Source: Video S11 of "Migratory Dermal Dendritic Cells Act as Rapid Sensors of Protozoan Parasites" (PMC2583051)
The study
The authors use intravital two-photon microscopy in the ear skin of living, anaesthetised mice to film dendritic cells of the skin, in undisturbed tissue and after different materials, including the parasite Leishmania major, are introduced into the dermis.

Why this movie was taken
It is the beads-only condition, to be compared with skin given parasites or beads plus parasites. Inert fluorescent beads (2 µm, red) were injected into the dermis of a CD11c-YFP mouse, in which dendritic cells express cytoplasmic YFP (yellow). No parasites were injected. The caption refers to one dermal dendritic cell; two large yellow objects are in view, and the paper does not say which is meant. Single panel; each frame is a maximum projection of a 24 µm stack. The printed clock (hh:mm:ss) runs from 0 to 8 min over 17 frames, about 30 s apart; clock zero is not the time of injection. Scale bar 12 µm.

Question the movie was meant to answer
How does a dermal dendritic cell behave (shape, movement, any handling of the particles) when only inert beads are present?

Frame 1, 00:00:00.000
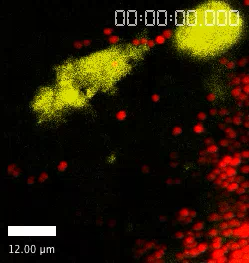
Dermal dendritic cells are the sentinels of the skin's connective tissue: they probe the space between collagen fibres with actin-driven protrusions, take up particles and carry antigen to lymph nodes. In undisturbed dermis they are known to crawl actively, and microbes or tissue damage can change that behaviour. The inert beads test how much of a response comes from the injection and the presence of particles alone, without parasite molecules. At 2 µm they are small enough to be phagocytosed.

Cytoplasmic YFP shows one cell about 35 µm long and polarised in outline, with a broad body, a lobed, uneven end and a thin, faint process at the opposite end. This shape suggests a cell spread through the matrix and possibly crawling, but one frame cannot show direction. Its neighbour is a smooth oval of about 17 by 14 µm without visible protrusions, perhaps a rounded dendritic cell or an autofluorescent skin structure.

Most beads lie in a dense deposit away from the elongated cell, with scattered ones nearby and a short row beside its thin process. One bead overlaps the cell body; because this is a 24 µm projection, it could be inside, above or below. Uptake is therefore unproven, and the cell has no obvious orientation toward the main deposit.

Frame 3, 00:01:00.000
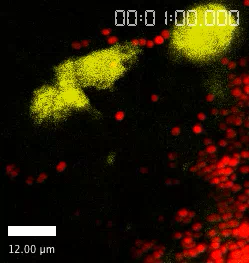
The dendritic cell is remodelling its edges without yet going anywhere. Its thin process pulls back about 1.5 µm relative to the neighbouring beads. The small projection between body and lobed end disappears, leaving a clear notch, and a faint new process about 3 µm long extends from the lobe. Such local extension and retraction probably reflects actin turnover and contraction as the cell probes the matrix. The far margin of the lobe barely moves, so this is not crawling. The new process points toward a lone bead but stops short of it, and one alignment does not show attraction.

The bead overlapping the body keeps its place among the free beads, so uptake stays unproven. The oval neighbour shifts about 1 µm relative to the beads, which slightly favours a rounded cell over a fixed skin structure. Within the deposit, one clump spreads several micrometres while many beads nearby stay put; an unlabelled cell may be carrying or pushing these beads.

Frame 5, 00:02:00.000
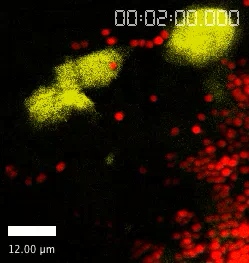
The dendritic cell now looks weakly polarised, drawing in one end while pushing out the other. Its thin process retracts another 3.5–4 µm and fades to a wisp, while the far margin of the lobed end, nearly still before, advances a little over 0.5 µm. Both changes progress through the minute, which probably reflects actomyosin contraction at the thin end and actin-driven protrusion at the lobe. The waist hardly moves, so this is shape change with at most the start of crawling, and it leads away from the main bead deposit. The faint process toward the lone bead gets no nearer, ending about 3.5 µm away, which weakens any case for attraction.

The bead over the body stays within about 0.3 µm of its place among the free beads while the cell margin draws in beside it. Less YFP now overlaps it, so cytoplasm may be withdrawing from an external bead, although a phagosome would also exclude YFP.

The oval neighbour shifts only about 0.4 µm more, too little to tell a rounded cell from a displaced skin structure. The deposit clump keeps pushing outward, its edge advancing about 2 µm, consistent with an unlabelled cell moving beads.

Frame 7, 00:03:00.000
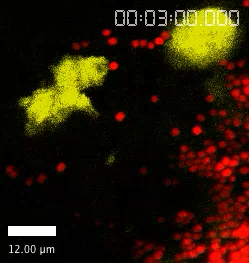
The dendritic cell withdraws from the bead that overlapped its body, leaving it behind in the matrix. Its rear margin retracts about 3.5 µm at a fairly steady pace, while the bead stays within about 0.3 µm of its place among the free beads. This resolves the earlier doubt: the bead was outside the cell, lying against, above or below it, and was not engulfed or dragged along.

The opposite end pushes out two blunt projections, each advancing roughly 1.5 to 2 µm, almost all in the second half of the minute. In the same half-minute YFP brightens across the cell by about a third while the oval neighbour does not change, so the shortening cell is probably thickening as its cytoplasm packs together, or has shifted in depth. Rear contraction coupled to actin-driven protrusion would explain the shape change, although the waist still holds its place. The side process toward the lone bead becomes distinct again but stops about 4 µm short.

A small YFP-poor spot appears near the retracting edge; it could be a vacuole or a membrane fold, and it holds no visible bead. Beads in the deposit keep rearranging locally.

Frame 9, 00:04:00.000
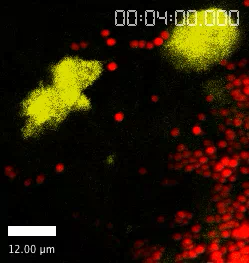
The dendritic cell continues to shift its bulk away from the bead it left behind, but more slowly. Its rear margin draws in a further 1.2–1.4 µm, little more than a third of the previous minute's retraction, opening a clear gap while the bead keeps its place among the free beads. The rear tapers and dims while the waist and lobe brighten slightly, so cytoplasm is probably being squeezed forward by cortical actomyosin contraction. The small YFP-poor spot loses contrast but persists and moves inward about 2 µm with the rear. A structure carried along in this way suits a vacuole in the cytoplasm, though a moving fold is possible.

At the front, one blunt projection flattens into the lobe while the other narrows and advances roughly 1 µm. This suggests competing protrusions, with one now favoured, though the cell has still not moved a full body length and its waist stays put. The side process shortens by about 2 µm without touching the lone bead, further weakening any case for attraction.

The oval neighbour stays smooth. The spreading bead group almost pauses, its edge gaining about 1 µm, so whatever moves these beads works in bursts.

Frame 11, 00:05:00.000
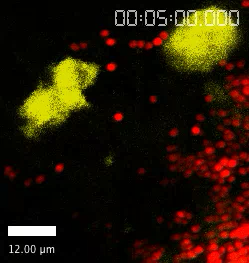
The dendritic cell keeps drawing in its rear, at close to the pace of the previous minute. The rear margin retracts about 0.8–1 µm, while the bead it left behind again stays in place among the free beads. The rear dims further as the waist and lobe stay dense with YFP, consistent with cytoplasm still draining forward. The YFP-poor spot there, about 2 µm wide, becomes more distinct and moves roughly 2 µm further inward, so it travels with the rear cytoplasm. It could be a persistent vacuole, part of the nucleus, or a gap between folds; it holds no visible bead.

The narrow front projection dims and stops advancing, so it was not clearly the winning protrusion, while the adjacent margin of the lobe gains only about 0.5 µm. The rear is therefore shortening without a matching advance at the front, which makes this contraction rather than travel. The side process broadens at its base and tapers, still about 6 µm from the lone bead.

The oval neighbour moves by less than 0.5 µm. In the deposit, the near-edge bead group starts moving again and pushes outward another 1.5 µm while brighter beads stay put, again consistent with an unlabelled cell.

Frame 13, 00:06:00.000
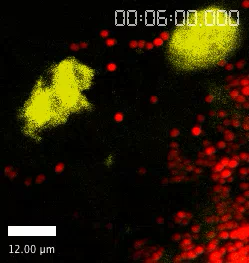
The dendritic cell is still drawing in its rear but is now extending on several sides, so it looks less like a cell with a single front. The rear margin retracts about 1.1–1.4 µm, continuing the roughly 1 µm per minute of the last few minutes, and the bead it left behind stays put. Beside the waist, a pointed process about 3 µm long sharpens, probably through local actin assembly. The tip of the narrow front projection gains under 1 µm and hooks sideways by about 2 µm, and the side process re-extends by about 0.5 µm rather than merging into the body. It still ends about 5 µm from the lone bead.

The rear YFP-poor spot persists and a second, near the waist, becomes distinct. Both cannot be the nucleus unless the cell has two, so vacuoles or gaps between folds are likelier for at least one; neither holds a visible bead.

The oval neighbour stays smooth. At the deposit's near edge, a group of about a dozen beads that has pushed out some 8 µm since the start spreads into an arc and begins to separate from the deposit, while brighter neighbours stay still. This strengthens the case for an unlabelled motile cell carrying or pushing them.

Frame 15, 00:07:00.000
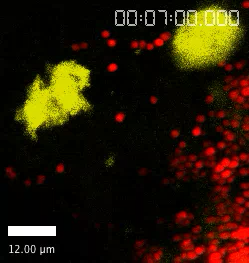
The dendritic cell goes on reshaping around a waist that stays nearly fixed, and is not yet crawling as a whole. Its rear margin draws in about another 1 µm, while the waist notch keeps its place to within about 0.5 µm. The outline does step sideways in the last half-minute, but some beads at other depths step the same way by a smaller amount, so tissue movement during the stack explains part of it. Contraction of the rear with local protrusion elsewhere still fits best, and the cell carries no visible bead.

At the front, the hooked projection straightens and fills with YFP, and a second pointed one sharpens beside it, again in the last half-minute. The pointed process beside the waist lengthens by about 1 µm, deepening the cleft between it and the body. The side process withdraws slightly from the lone bead, further weakening the case for attraction. The rear YFP-poor spot narrows but persists, moving inward about 1 µm with the retracting margin; the waist spot persists too.

The oval neighbour shifts only about 0.4 µm. The arc of beads draws back about 1 µm and breaks into a looser group while bright neighbours stay still, consistent with an unlabelled cell changing shape.

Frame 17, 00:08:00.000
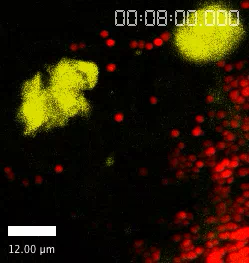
The dendritic cell reverses: the end that had been withdrawing swells into a broad, blunt lobe, while the former front draws in slightly. The lobe advances about 2.4 µm relative to the free beads, mostly in the second half-minute, after the front's two pointed projections have blunted and retracted roughly 1 µm. YFP in this end, which had been dimming, brightens by nearly half, so cytoplasm is flowing back into it. Actin-driven protrusion has probably shifted between ends while the waist between them stays within 0.5 µm of its place.

The lobe returns toward the bead left behind, halving the gap to about 2 µm without contact; this could be chance. The side process stays short of its lone bead. The YFP-poor spot at this end moves back outward about 2 µm with the lobe and lengthens into a curved cleft, which fits either a stretched vacuole or a gap between folds.

The smooth oval neighbour shifts about 1.3 µm, back toward where it began, and the loosened bead group almost stops moving. Over eight minutes, the elongated cell probes and reshapes continually around a nearly fixed waist, with no visible bead uptake.

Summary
Dermal dendritic cells sample connective tissue by coupling protrusion, probably driven by actin, with contraction, probably driven by actomyosin. At 0 min the YFP-expressing cell is about 33–35 µm long, with a thin process at one end and a lobe at the other. Between 0 and 2 min the process retracts while the lobe starts to extend. From 2 to 4 min the rear withdraws past a bead that had overlapped it, leaving the bead in place; the lobe pushes out blunt projections and the cell brightens, probably as it thickens. The rear then draws in at roughly 1 µm per minute to 7 min. By 8 min the former rear swells back toward that bead and the front draws in slightly.

The cell ends shorter, at roughly 25 µm. The centre of its YFP area has shifted about 7 µm, but mostly because the rear shortened by about 12 µm; the front gained only about 3 µm and the waist notch stayed within about 0.5 µm after the first half-minute. The smooth oval neighbour extends no protrusions. One group of beads pushes about 8 µm out of the deposit in bursts, partly separates by 6 min and then draws back slightly, while bright beads nearby stay put.

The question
With only beads present, the elongated cell keeps changing shape and extends and retracts short projections, but shows no lasting direction (compare 0, 4 and 8 min). It does not visibly take up, carry or home to beads. The clearest evidence is the bead uncovered between 2 and 4 min, and the side process that comes no nearer than about 3 µm to its lone bead. Tiny or out-of-stack beads could be missed only if dim.

The study's companion films give a rough comparison. In undisturbed dermis several dendritic cells crawl while changing shape. With parasites and beads, the one cell shown keeps its body within 1–2 µm over its first eight minutes and later extends a thin process about 20 µm long. The beads-only cell does neither: it forms no long pseudopod but stays restless.

The movie therefore answers partly. It shows behaviour clearly for one cell over eight minutes, but the oval object behaves differently and its identity is uncertain. The time since injection is unknown, and single cells cannot establish a difference between conditions.

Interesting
1. A bead group several micrometres across leaves the deposit at about 1.5 µm per minute on average, pauses between 3 and 4 min, forms an arc by 6 min and loosens by 8 min. An unlabelled phagocyte, perhaps a neutrophil or macrophage, may be carrying or pushing the beads; after bacterial injection into the dermis, recruited neutrophils are known to carry bacteria away from the site (PMC4363629). I am moderately confident. Repeating this in LysM-GFP mice, or with a membrane dye, would test it.

2. The elongated "cell" reshapes around a notch that hardly moves, with YFP-poor spots, one of which persists from 3 to 8 min and travels inward and back with the rear. The notch could be a narrow gap between fibres, or the boundary between two touching cells, which would change how retraction and reversal are read; cultured dendritic cells can squeeze through gaps under 2 µm wide (PMC4796365). The travelling spot may be a vacuole. I favour one cell, with low confidence. Individual z-slices, a nuclear label and collagen second-harmonic imaging would decide.

3. The oval shifts about 1.6 µm by 5 min and is within 1 µm of its start by 8 min, relative to beads. It may be a rounded, tethered or dying cell, or an autofluorescent structure being displaced. Confidence is low. Spectral imaging and a death dye would test this.

